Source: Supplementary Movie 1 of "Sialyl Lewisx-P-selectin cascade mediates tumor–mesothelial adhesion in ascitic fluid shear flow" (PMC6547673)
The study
The authors isolated metastatic cancer stem cells (M-CSCs) and non-metastatic ones from human ovarian cancer lines (mainly SKOV-3), grew them as floating spheroids, and perfused them through microfluidic channels to test how they interact with human peritoneal mesothelial cells (HPMCs) at shear stresses like those of ascitic fluid.

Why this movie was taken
It is the comparison case for a second movie in which the HPMCs were blocked with an anti-P-selectin antibody. Here M-CSC spheroids are perfused over an HPMC-coated channel at 0.05 dynes/cm². The legend says the HPMCs were "pretreated" without naming the agent; isotype control antibody is likely but not stated. Green is CMFDA CellTracker dye in the tumor spheroids; the HPMCs are not described as labeled. Fluorescence microscopy, 4x objective, single panel, 1 image per second; the printed clock runs from 0 to 30 s. Scale bar 100 µm. Flow direction is not stated.

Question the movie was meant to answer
How do the spheroids move over the mesothelial cells under this flow, and do any interact with the surface?

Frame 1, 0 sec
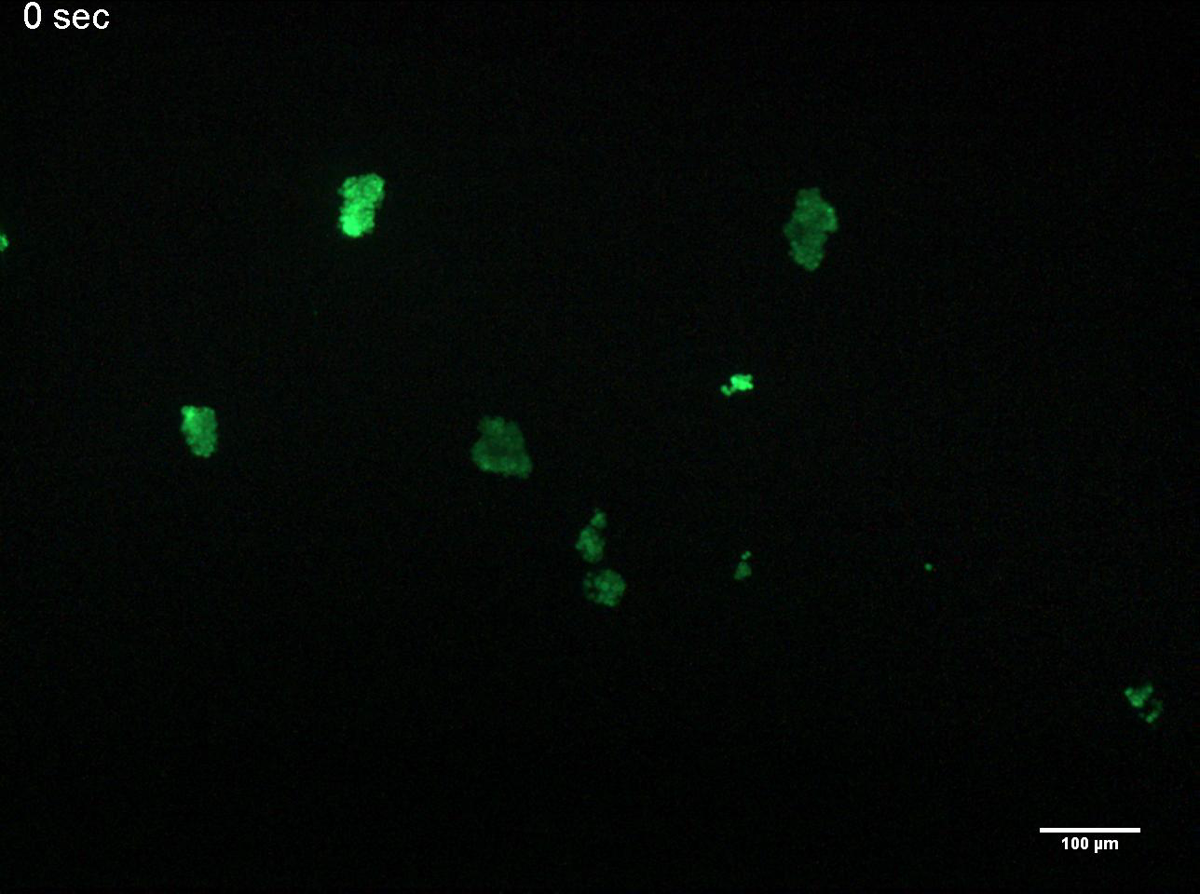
Ovarian cancer spreads mainly by shedding cell clusters into ascitic fluid, which carries them to the mesothelium lining the peritoneum. Here floating M-CSC spheroids play the shed clusters, and the HPMC layer on the channel floor plays the lining. A spheroid near that surface is pushed along by fluid drag and slowed by any bonds it forms. Selectins, known best from leukocytes on endothelium, bind fucosylated, sialylated ligands with fast on and off rates, so cells can tether and roll rather than simply stop. The companion P-selectin blockade suggests that the mesothelial cells may hold tumor clusters this way; at 0.05 dynes/cm² the drag is gentle, so even a few bonds could matter.

At 0 s, the tumor cells are present as separate, irregular aggregates, the largest roughly 60–80 µm long with many cells still joined, alongside clusters of a few cells and one speck that may be a single cell. CMFDA is retained by cells with active esterases and intact membranes, so the labelled spheroids were probably viable when loaded. Their brightness differences could reflect dye uptake, thickness or height above focus. The unlabelled HPMCs are invisible, so contact must be inferred from motion, and one frame cannot separate drifting, rolling and arrested spheroids.

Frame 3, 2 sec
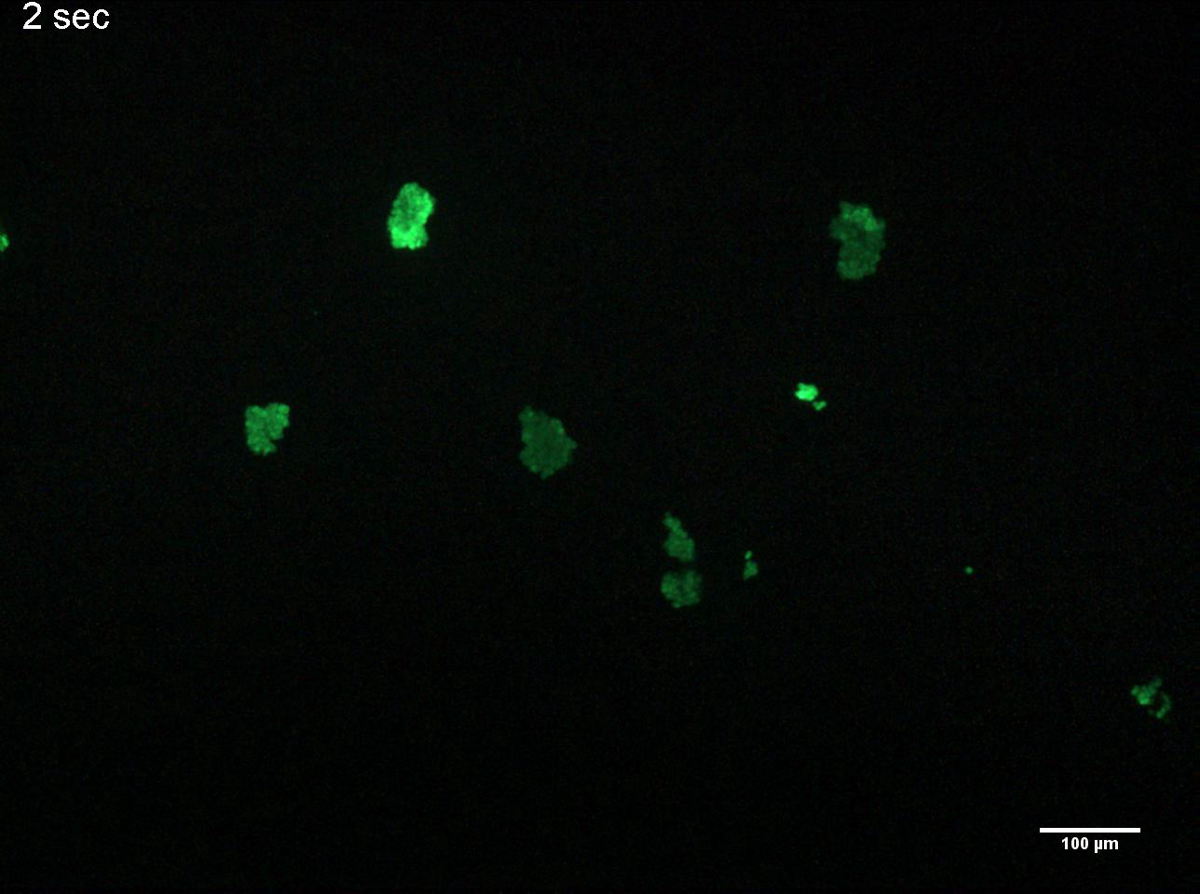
The flow is carrying the M-CSC spheroids over the mesothelium, and their uneven speeds suggest that surface contact resists the drag. Nearly all move in one common direction, presumably downstream. The three largest aggregates cover roughly 45–50 µm in 2 s (about 22–25 µm/s), while the small bright cluster and the neighbouring pair travel at about 35–43 µm/s. Two loose clusters creep only 3–4 µm/s, and the cells at the upstream edge stay put, probably held.

A large spheroid riding freely near the wall reaches into faster fluid and should outrun a small one. At this shear in a watery medium it would probably exceed 50 µm/s, so the slow large aggregates fit transient bonds, though friction or uneven flow could contribute. The small cluster's trailing cells swing round to lead, and the larger outlines change each second, as tumbling or rolling would produce. Shear also rotates unbound spheroids, so this alone does not demonstrate selectin rolling.

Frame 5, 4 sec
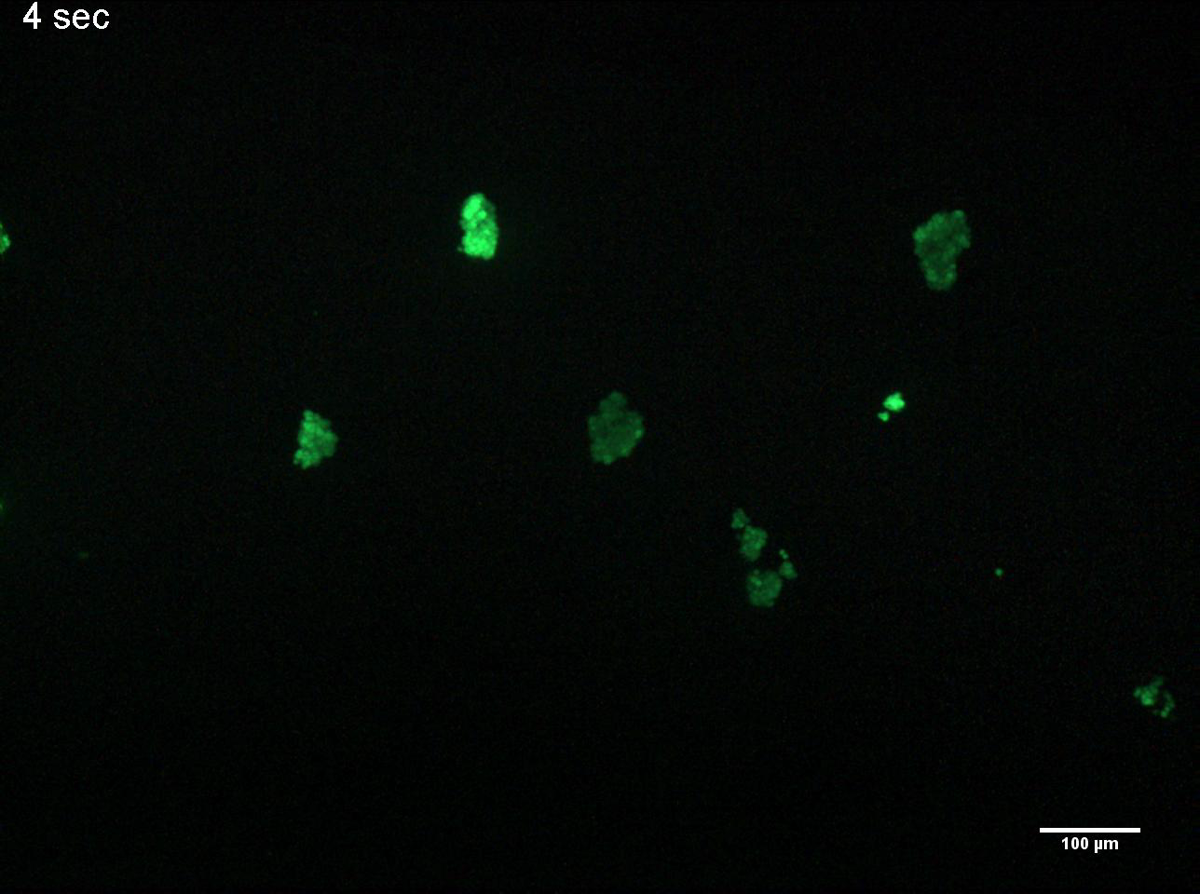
The M-CSC spheroids are moving in uneven steps, as brief mesothelial contacts could produce, and the loose pair has caught up with the few-cell cluster that was creeping ahead of it. The middle large aggregate advances about 17 µm in the first second and 50 µm in the next, also shifting sideways while the other large aggregates drift slightly the other way. The spheroid behind it goes from about 18 to 30 µm/s, whereas the brightest moves steadily at about 33 µm/s. A few short-lived bonds, selectin-mediated or otherwise, could brake an aggregate and release it, but uneven shape alone can make a tumbling body lurch.

The few-cell cluster begins to leave its spot before the pair arrives, so a weak tether may have failed. By 4 s the pair's rounder member lies against it, and it moves on at about 27 µm/s, pushed, drawn along or sticking. Tumor clusters might gather neighbours this way, although bodies at different heights could merely overlap. The loose cluster farthest downstream and the cells at the upstream edge barely move, so they remain the best candidates for firm holding.

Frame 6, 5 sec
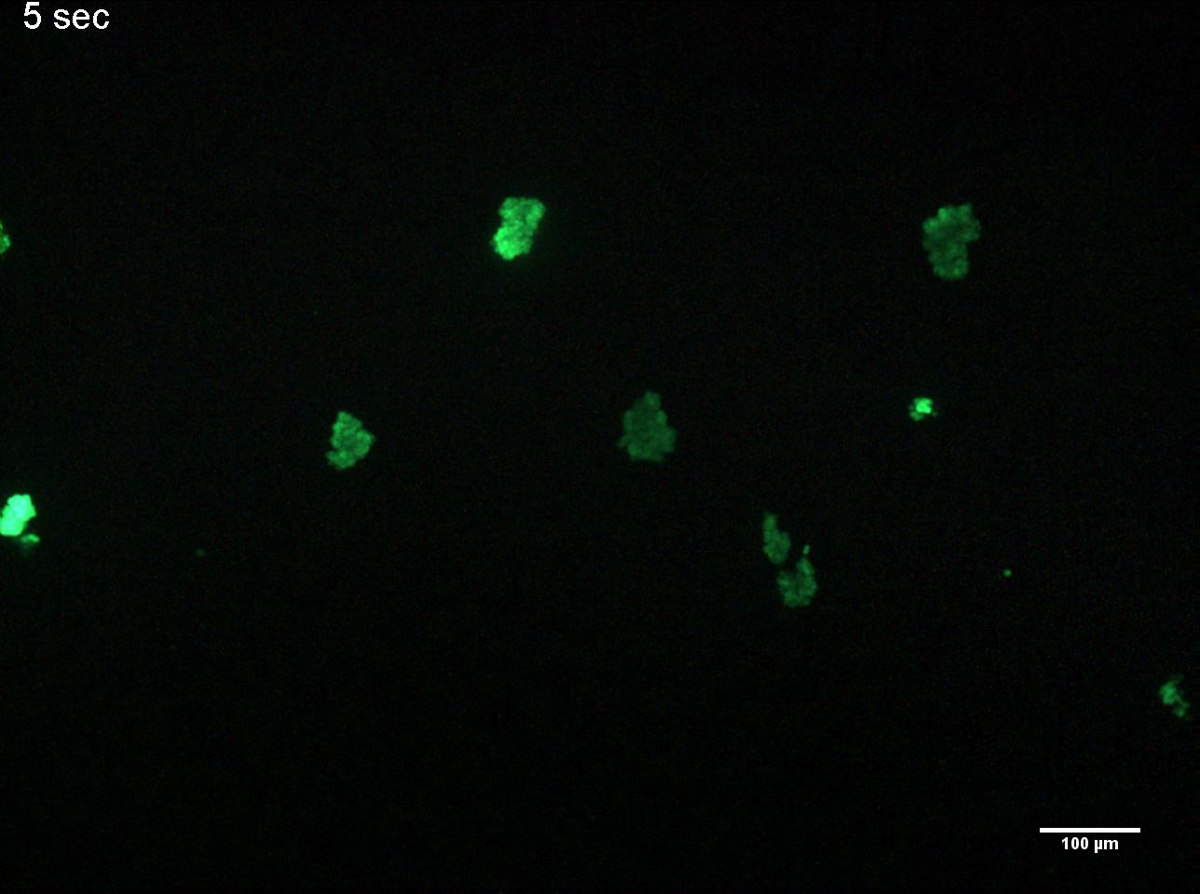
The M-CSC spheroids appear to be switching between braked and moving states, as contacts lasting only seconds would produce. The large aggregate farthest downstream advances only about 9 µm this second while shifting nearly as far sideways. The brightest, rear and middle large spheroids cover roughly 39, 34 and 32 µm. An off-centre tether could slow an aggregate and swing it across the flow, though its lobed shape pressing on the surface could do the same.

The few-cell cluster now overlaps the front flank of the pair's rounder member and keeps advancing, so the two have probably met. The loose cluster near the downstream edge, which I listed as a candidate for firm holding, moves about 20 µm, so its hold was temporary. At the upstream edge, the visible tip of another cluster creeps into view at under 1 µm/s.

A faint speck, if it is the same particle in both frames, travels about 115 µm. It probably rides in faster fluid above the layer, so it shows that the stream can outrun the spheroids without giving the speed at their height. A very bright aggregate with a small attached or neighbouring piece also enters from upstream.

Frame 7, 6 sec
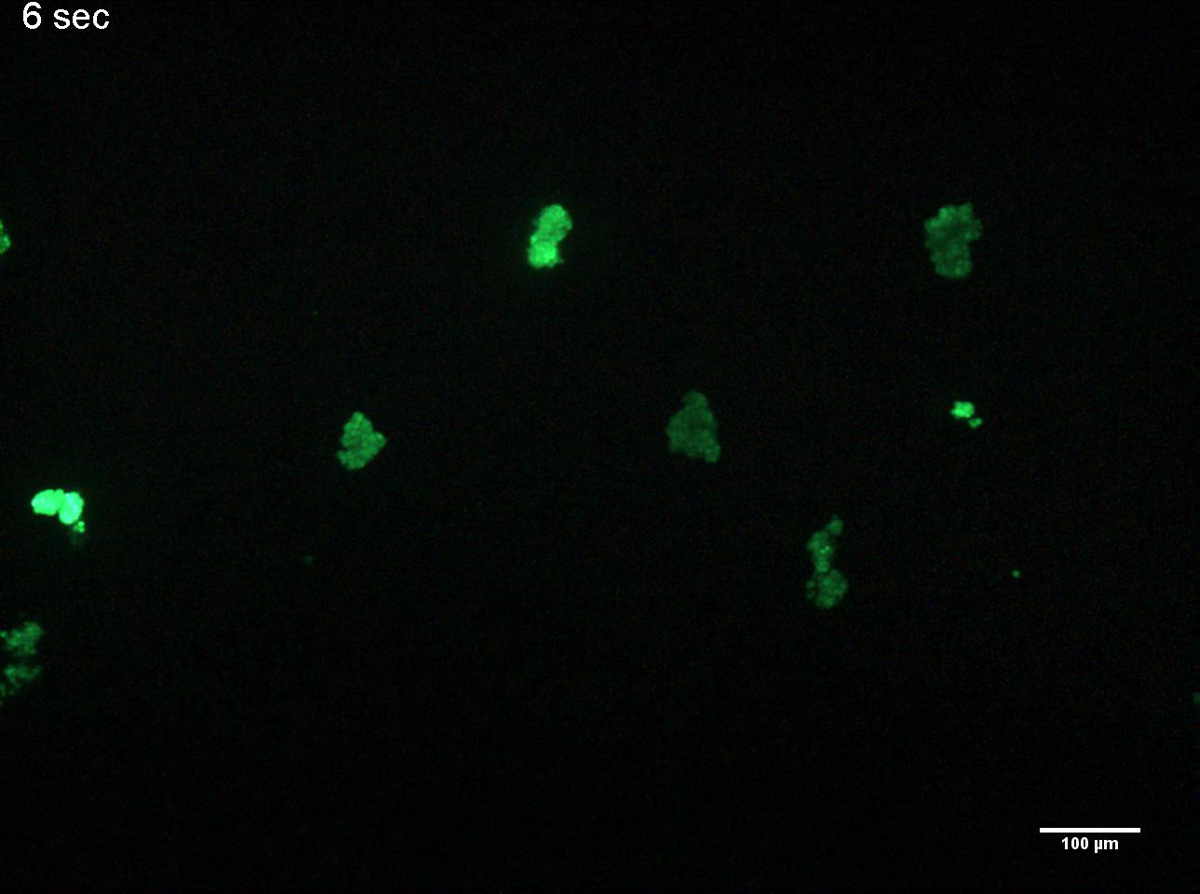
The mesothelial surface is now probably holding two M-CSC spheroids against a stream that is still moving. The farthest-downstream large aggregate, already slowing, advances only about 2 µm and keeps its outline. The rear one drops from about 34 to 11 µm/s, also with little turning. Travel and tumbling falling together fits a hold with several contacts better than shear rotation of a free body, though a lobe snagged on the layer could do the same and the bond type is not shown.

Flow has not paused: the middle and brightest aggregates cover about 46 and 31 µm, and the faint speck repeats its fast step (about 108 µm), supporting its identity as one particle. At the nominal shear in a watery medium, that speed corresponds to roughly 20 µm above the surface, within reach of a spheroid's height. The very bright newcomer, oblique and perhaps partly out of view a second ago, now lies lengthwise along the flow with its small piece still beside it, so they are probably joined. Two loose clusters enter from upstream, and the upstream-edge cells hardly move.

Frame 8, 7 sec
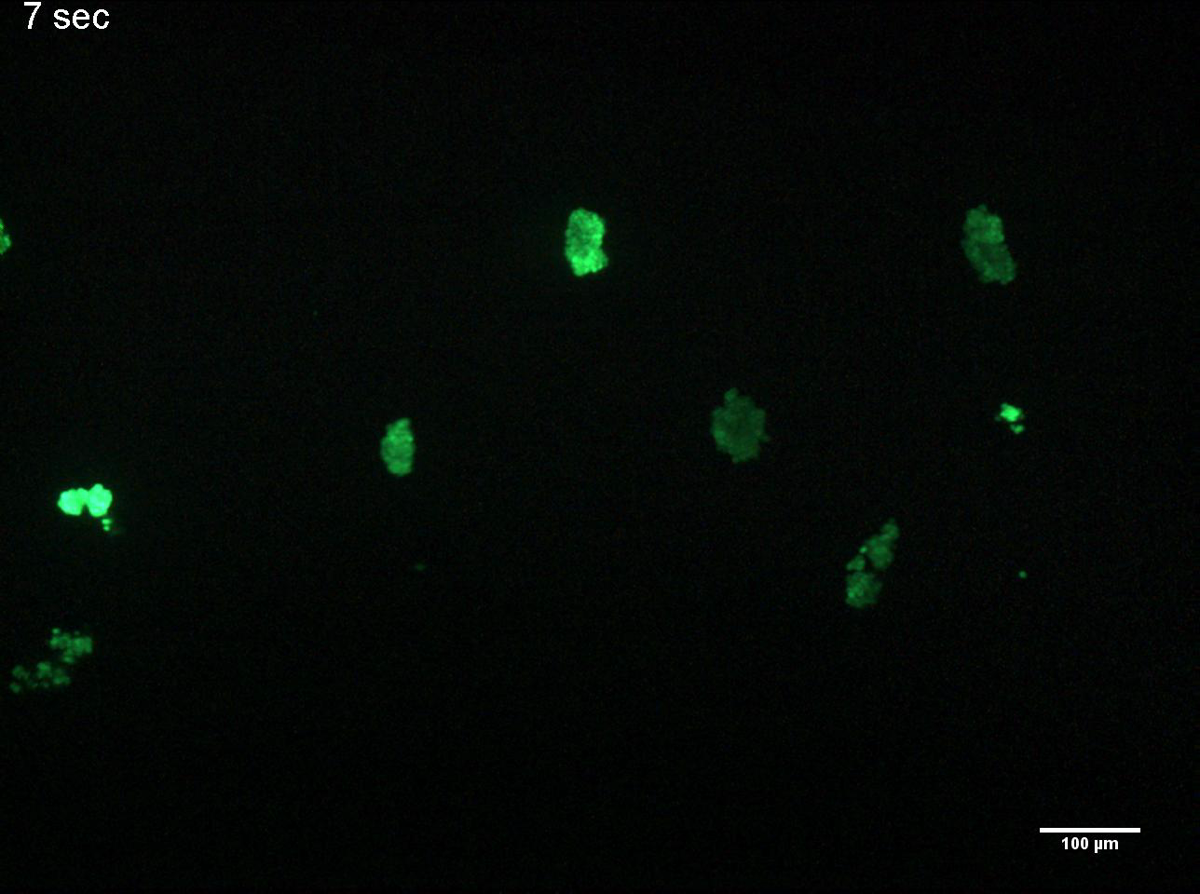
Both M-CSC spheroids that had slowed now move off again, so these were brief pauses rather than firm adhesion. The farthest-downstream large aggregate jumps from about 2 to 36 µm/s and the rear one from about 11 to 38 µm/s, and both change outline again as they go, so turning returns with travel. If contacts with the mesothelium were holding them, they gave way within about a second. That suits fast-dissociating, selectin-like bonds, but a snagged lobe slipping free would look the same.

A surge of flow is an unlikely cause, because the middle aggregate (about 46 µm/s) and the faint high speck (about 111 µm/s) hardly change speed. The few-cell cluster that the pair caught now lies between the pair's two members, still carrying its bright tip, so it has probably joined them in one loose aggregate. The very bright newcomer moves about 28 µm in step with its small piece, further supporting that they are joined. The possible single cell downstream creeps only about 7 µm, probably close to or touching the layer, and the upstream-edge cells still move less than 1 µm.

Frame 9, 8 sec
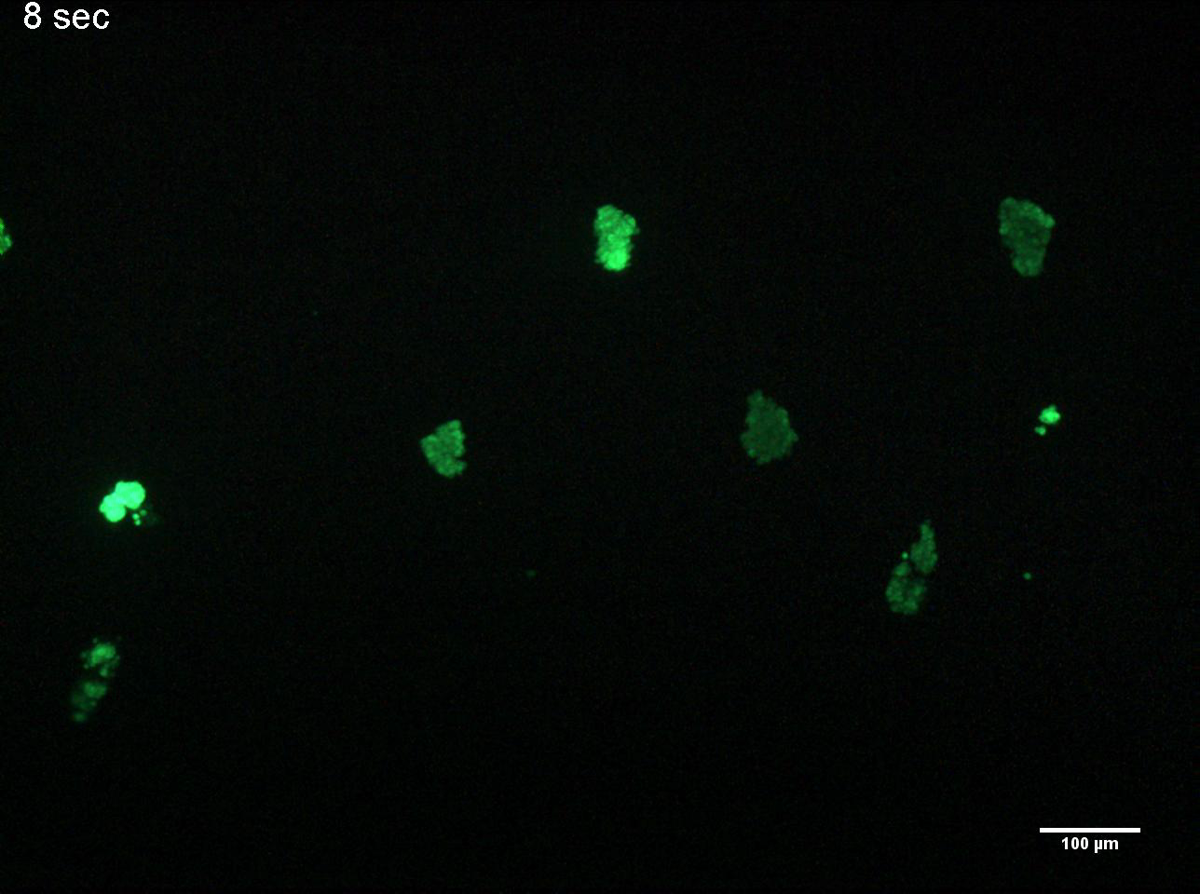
The shared stream keeps carrying the M-CSC spheroids over the mesothelium, and their independent braking continues without producing a new stop. The middle large aggregate slows from about 46 to 29 µm/s while the rear one reaches about 46 µm/s. The high speck still covers about 110 µm, so a flow change does not explain the opposite shifts. A few contacts dragging on one spheroid could, but so could an uneven body meeting the surface at a new angle.

The two loose clusters that entered upstream now look like parts of one loosely joined aggregate. They swing from lying nearly along the flow to across it, yet stay roughly 40 µm apart as the trailing part travels farther. Contact under the slower part could pivot it, though tumbling could also do this. The very bright two-lobed spheroid turns too, advancing about 37 µm, so turning does not mark capture. The possible single cell creeps only about 5 µm, and the upstream-edge cells remain held.

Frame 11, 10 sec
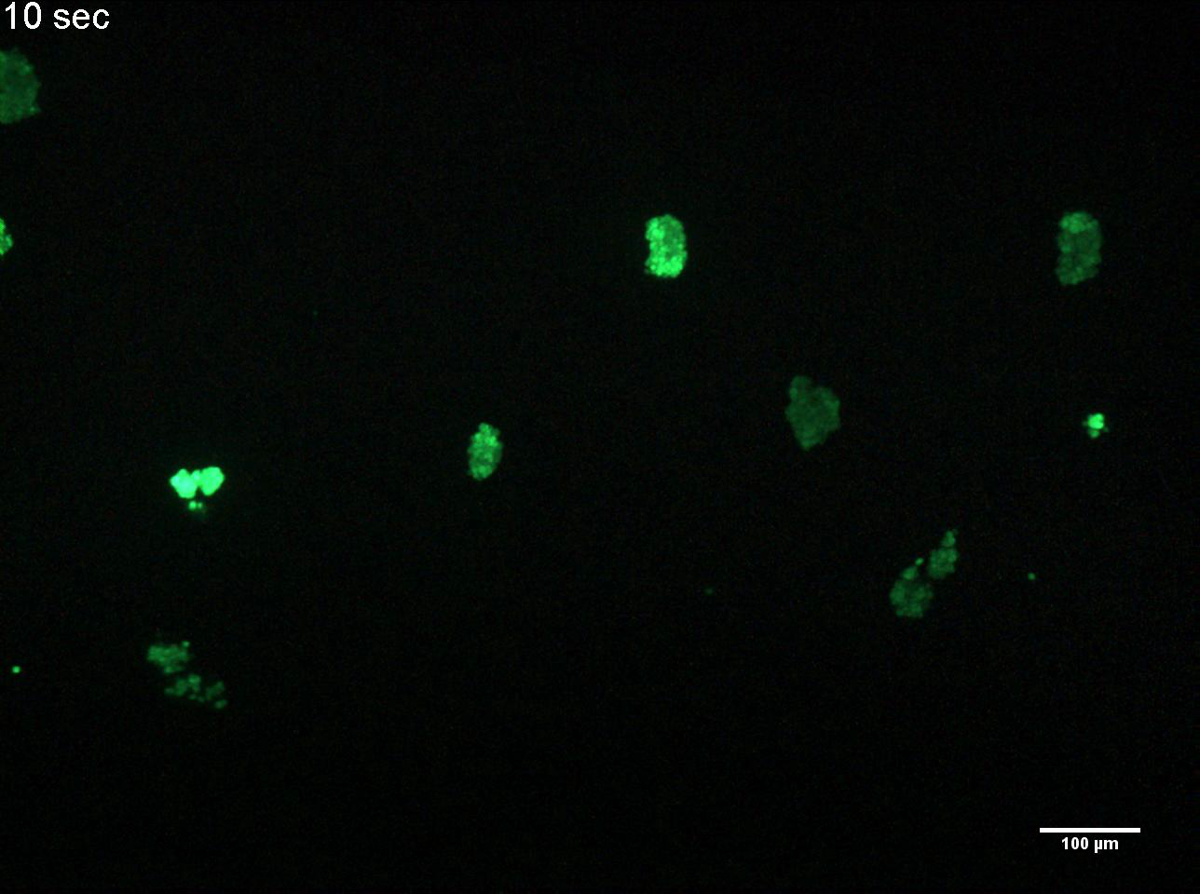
The stream near several M-CSC spheroids may have eased, since the three downstream large aggregates, the rear one and the small cluster all drop to about 15–26 µm/s in the first second. The high speck also slows from about 110 to 87–92 µm/s, though it could have sunk. Shared slowing points away from separate bonds, but the upstream spheroids keep moving at about 32–46 µm/s, so any easing was uneven.

The very bright spheroid is turning end over end: its lobes overlap into one disc, then separate along the flow, while its small piece stays alongside, probably near the turning axis. Rolling on the mesothelium or free shear tumbling could do this.

The best new candidate for attachment is the loose two-lobed aggregate near the possible single cell. One lobe advances only about 5 µm in 2 s while the other swings about 20 µm downstream, as if pivoting on an anchored or snagged contact. The upstream-edge cells advance by about 1 µm, so they are nearly held, and another large aggregate enters nearby.

